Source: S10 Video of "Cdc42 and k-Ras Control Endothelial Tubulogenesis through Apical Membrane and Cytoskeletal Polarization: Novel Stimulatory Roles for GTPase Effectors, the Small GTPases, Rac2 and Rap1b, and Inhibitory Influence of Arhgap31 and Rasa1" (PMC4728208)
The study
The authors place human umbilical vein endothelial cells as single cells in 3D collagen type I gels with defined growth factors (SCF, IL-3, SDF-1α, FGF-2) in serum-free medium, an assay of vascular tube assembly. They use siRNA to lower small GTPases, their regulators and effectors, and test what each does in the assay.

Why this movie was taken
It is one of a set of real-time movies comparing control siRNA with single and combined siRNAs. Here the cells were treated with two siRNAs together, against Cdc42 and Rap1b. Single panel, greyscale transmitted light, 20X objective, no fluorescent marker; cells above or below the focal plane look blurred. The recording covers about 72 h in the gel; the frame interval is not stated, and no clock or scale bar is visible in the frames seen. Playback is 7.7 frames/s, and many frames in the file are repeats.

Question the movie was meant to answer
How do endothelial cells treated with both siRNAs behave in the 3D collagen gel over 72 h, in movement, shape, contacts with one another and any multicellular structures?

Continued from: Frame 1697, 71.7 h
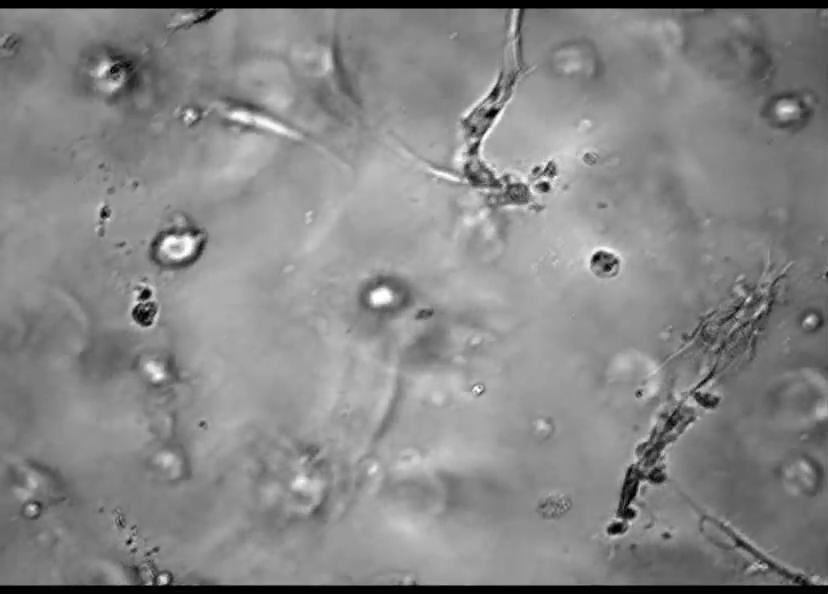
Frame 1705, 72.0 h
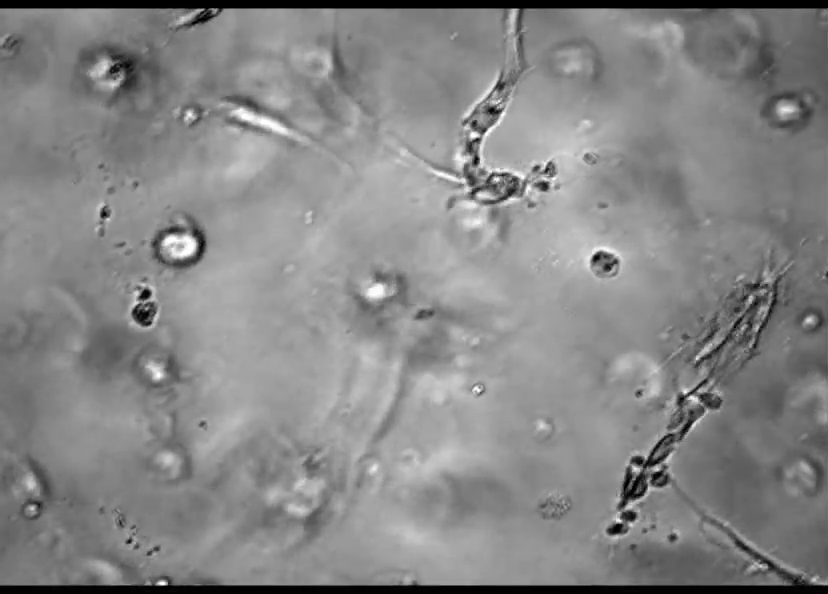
The endothelial cells are still remodelling in the last minutes, so they finish the 72 h motile rather than settled into tubes. The bent cord's lower end draws back slightly from the small dark bodies beside it and swells into a rounded, dark-edged outline, with a short process pointing back beneath the bridge. This could be a cell rounding up or curling on itself, or a vacuole, but one brief view cannot make it a lumen.

The far-side cord's bunched lower part opens into a row of oval segments, and its frayed upper end draws together into smoother, thicker strands. Those strands were therefore probably mostly cell processes, not just retraction fibres or collagen as I suggested. The gap they enclose is probably intercellular space, like the one that collapsed earlier.

The left-hand cell becomes smoother and rounder, completing its retraction, while the mid-field cell turns irregular again. The thin bridge and the lower-edge process hold. Weak adhesion remains a plausible but untested explanation for this turnover.

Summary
Endothelial cells build tubes in collagen by gripping it through integrins, digesting paths, joining neighbours and fusing vacuoles into lumens; in other work Cdc42 and Rap1b are among the GTPases that control this vacuole and polarity programme (PMC7307772), and Rap1 proteins also support integrin and VE-cadherin adhesion (PMC12155061). With both targeted, the cells begin mostly single and round (0.0 h). Some send out processes by 6.4 h and join into short chains by 13.7–18.4 h. From about 24 h, long extensions repeatedly collapse and regrow, as in the central cell, which shortens by 25.3 h, regrows by 31.1 h and rounds up by 55.1 h. Enclosed spaces appear in two assemblies at about 25–30 h and close. Larger groups link by 41.1 h, separate by 50.2 h and partly rejoin by 56.4 h. A new upper chain forms at 59.6–68.1 h, and its bridge thins by 71.7 h. The cells finish in bent or bunched cords beside round cells and dark bodies. Actomyosin pulling against weak adhesions could explain this turnover, with residual Cdc42 or Rac driving protrusion, but neither was measured.

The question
The movie answers most of this. The treated cells remain motile, change repeatedly between round and elongated, and make contacts that often break and re-form (18.4, 41.1, 50.2, 61.9 and 66.2 h). They build short chains and cords, some lasting many hours, but no continuous lumen is evident: spaces at 25–30 h close, and the gap between far-side strands opens after 61.2 h. In the study's control movie, by contrast, most cells in view are elongated and linked into a branching network by about 14 h, and multicellular tubes with lumens are reported. Cdc42 siRNA alone, as reported, gives motile clusters with unsustained lumen attempts, which this movie resembles; Rap1b siRNA alone gives longer networks of cords without tubes. So loss of durable networks looks more like the Cdc42 effect, but these are single fields and the comparison is by eye. The movie cannot show how far each protein was lowered or whether contacts are true junctions, and small or out-of-focus lumens could be missed.

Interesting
1. One small dark body repeatedly parts from and rejoins the upper elongated cell (48.7–52.1, 59.2–61.9 and 67.9–71.4 h). Its own dark spot, process and final spindle shape suggest a living neighbour that is poorly joined, but a torn rear is not excluded; confidence is moderate. Retreating cells also shed specks (47.5 and 71.7 h), which retraction or poor health could explain. Membrane and nuclear labels with a caspase reporter would distinguish these.

2. Collapsed cells often regrow along a similar axis (central cell, 25.3–31.1 h; lower-left spindle, 65.0–68.1 h), and one cell returns along a thread left by its old contact (20.5–24.2 h). Digested tunnels, aligned collagen or the thread itself could guide them, though retained polarity could too; confidence is moderate. Collagen reflection imaging, with and without an MT1-MMP inhibitor, would test this.

3. Some cells are lost while neighbours stay active. The dark cell beside the upper ragged cells has processes early on, stops moving by about 17.7 h, changes abruptly at 21.3–21.5 h into clumped contents within a pale outline, and then hardly changes to 72.0 h. It has most likely died; whether the knockdown caused this is unknown. A viability dye, with single-cell staining for Cdc42 and Rap1b, would help.

